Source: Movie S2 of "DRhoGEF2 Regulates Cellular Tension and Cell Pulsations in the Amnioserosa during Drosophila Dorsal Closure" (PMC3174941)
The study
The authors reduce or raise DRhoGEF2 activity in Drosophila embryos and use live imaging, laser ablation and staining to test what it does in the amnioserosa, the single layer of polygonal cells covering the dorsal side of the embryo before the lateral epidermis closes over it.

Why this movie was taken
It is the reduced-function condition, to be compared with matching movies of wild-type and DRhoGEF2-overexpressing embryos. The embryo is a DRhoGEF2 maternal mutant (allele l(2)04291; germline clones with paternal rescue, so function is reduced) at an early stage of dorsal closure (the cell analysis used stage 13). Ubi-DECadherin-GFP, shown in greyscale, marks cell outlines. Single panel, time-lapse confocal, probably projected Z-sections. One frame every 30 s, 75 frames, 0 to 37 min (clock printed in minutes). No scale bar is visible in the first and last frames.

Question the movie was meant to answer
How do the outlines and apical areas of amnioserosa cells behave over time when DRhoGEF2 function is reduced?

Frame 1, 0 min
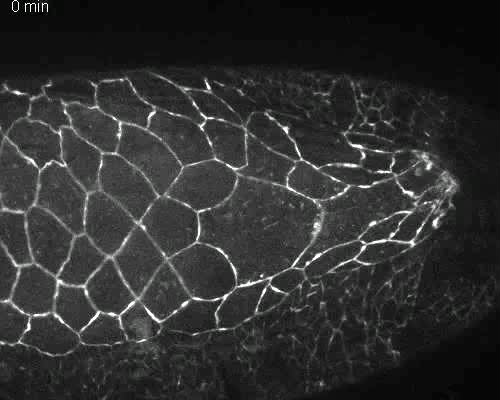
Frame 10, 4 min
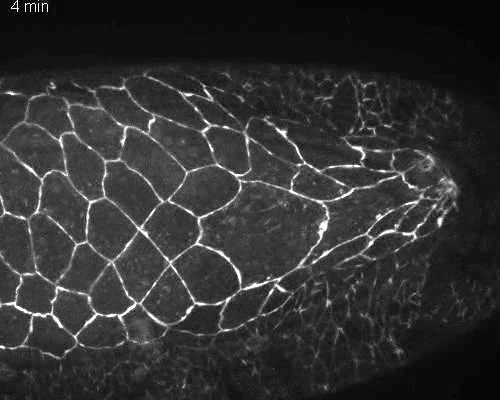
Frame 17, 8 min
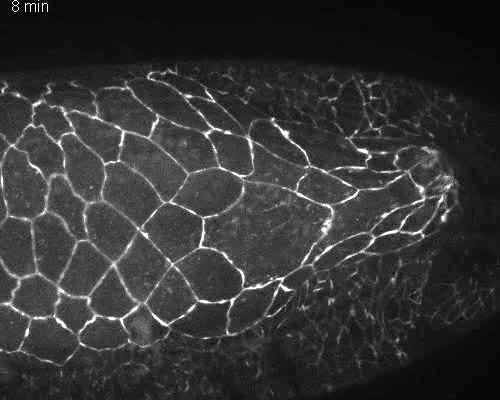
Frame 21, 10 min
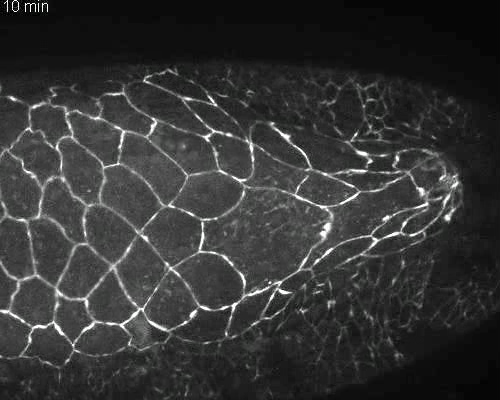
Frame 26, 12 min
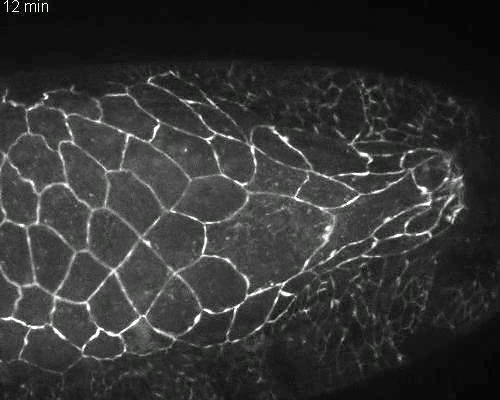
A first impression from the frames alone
The only strongly and lastingly shrinking cell is the giant one, and it shrinks in steps. Seen: the giant cell loses about 43% of its apical area in steps with partial rebounds, sharply near frames 68-73, while the other cells tracked in the notes pulse with almost no net loss. The behaviour is ratchet-like in one cell of a sheet that otherwise does not ratchet. Known: amnioserosa cells in normal closure eventually shrink irreversibly, and some leave the sheet early. Inference: this cell may be an early ingresser, may be relaxing from an abnormally large starting size, or may be squeezed by local zipping at the canthus. Net shrinkage under reduced DRhoGEF2 may therefore depend on cell size or position rather than on pulsing, which nearly all cells still show.

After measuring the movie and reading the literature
Giant cell shrinks, but its neighbour does too
In this mutant fly embryo a giant cell near one corner of the closing gap loses about a third of its surface, but it is not alone: the large cell beside it shrinks about as much and cells near that corner tend to shrink, as they do in a normal embryo, although location alone predicts less than half of the giant's loss.

Two tests count against a simple answer. Distance from the canthus, fitted to the other cells, predicts a 15% loss for the giant cell, while 35% is observed. And the tests that would settle the cause, z-sections for tilt, myosin, and giants at other places in several embryos, cannot be run on these files.

The giant cell does shrink: 8734 to 4965 px (-43%), or -35% when six minutes at each end are averaged, whatever the segmentation settings. It is not the only one. Two of 31 tracked cells lose more than 30%; the other is the large cell between the giant and the canthus, at -43% (26 to 54% under other settings). More widely, 7 of the 8 other cells near the canthus lose more than 10%, against 5 of 22 farther away, though only 2 of those 8 lose more than 20%. Loss follows distance (rho 0.71; 0.67 without the two large cells). Size shows no rank effect; its linear effect (p 0.03) rests wholly on those two cells.

The steps are ordinary. The giant scatters around its decline by 4.4% of its area, no more than other cells, and a neighbour falls 25% in 1.5 minutes and recovers. The final sharp fall ends with the movie, so whether it lasts is unknown.

The giant narrows from 112 to 78 px across, keeping its length until late; its neighbour narrows likewise. Tissue near the canthus narrows by 8 to 24%, trunk tissue by 4 to 5%. Mainly mediolateral contraction is known here (PMC3997421). In wild type, all 13 retained cells near the canthus shrink (median -49%) and 7 farther cells do not as a group. Giant size is not needed for canthal shrinkage, but may add to it. In another mutant movie 3 of 3 giants barely change in 13 minutes, a weak test.

Delamination at the posterior canthus is known (PMC12402285), but such cells stop pulsing and this one rebounds. Tilt remains open.

The paper shows unequal apical areas (Fig 1I), low recoil (Fig 2), irregular pulsation and what looks like this embryo (Fig 3B), and flat myosin (Fig 5B), but no analysis of net loss by size or place.

Seen: two large cells near one canthus narrowing, within a canthus-biased trend. Inferred: local closure as the main cause, about 0.55. Of low interest.

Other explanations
(1) Size relaxation, or size adding to position. For: the two largest cells lose most; size adds to a linear fit at p 0.03. Against: that effect vanishes without G and R, and the rank partial is -0.005; 3 of 3 giants in S8 change by about -2% in 13 min, a weak test because G itself loses only about 6% in its first 13 min; WT cells shrink at ordinary size. Probability as main cause 0.2.
(2) Early delamination. For: posterior canthi are a known site (PMC12402285), and no comparable giant is obvious there in Fig 3B at 120 min. Against: early delaminating cells become unpulsed, whereas G rebounds; larger, low-myosin cells delaminate less there; G is still the largest tracked cell at the end. Fate untestable in 37 min. Probability 0.1.
(3) Tilt, roll or projection. For: loss along one axis, and a late shift of the canthal region (R's centroid moves about 20 px). Against: G's interior intensity follows distant cells' (60 to 81, against 63 to 80 in c103), which excludes gross defocus but not tilt. Needs z-data; cannot be run. Probability 0.15.
(4) Segmentation error: rejected for G; affects R's exact value.
(5) Ratchet particular to one cell: not supported, since G's residual is ordinary and R falls too.

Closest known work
Nearest: PMC12402285 (opened at passages): delaminations occur mostly in the anterior half and at the posterior canthi; early ones turn from pulsatile to unpulsed contraction; larger, low-myosin cells delaminate less. Same: canthal location of area loss. Differs: other genotypes, cells that leave, and G rebounds and is not seen to leave. PMC3997421 (opened at passages): cell contraction is mainly mediolateral for most of closure. Same axis; differs: tissue averages, no giant. PMC3174941 (opened, source): same movie, unequal areas and reduced pulsation, no net loss by place. PMC10775355 (abstract only): cell aspect ratio rises during closure. Left as new: only the description of one giant and one large cell shrinking at the canthus of one DRhoGEF2 mutant embryo.

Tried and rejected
A first WT tracking without motion correction lost cells and was replaced by optical-flow-assisted propagation; the overlay was checked on 20 retained cells. Cells with failed outlines were dropped, so that set is not exhaustive; unpruned sets give the same sign but contain lost cells (distance rho 0.64 and 0.63; size rho 0.39 and 0.40, larger cells losing less). One near WT cell in the unpruned set (w149, 205 px) gained 26% and w74 gained 15% on a doubtful outline. WT cell 137 has a spurious boundary. The leading-edge landmark script gave no output; a check measures tissue-block width instead. No neighbour clearly compensates for G's steps (strongest rate correlation -0.44, c80). 'Distance alone explains G' was tested and rejected. S3 and S5 not quantified.

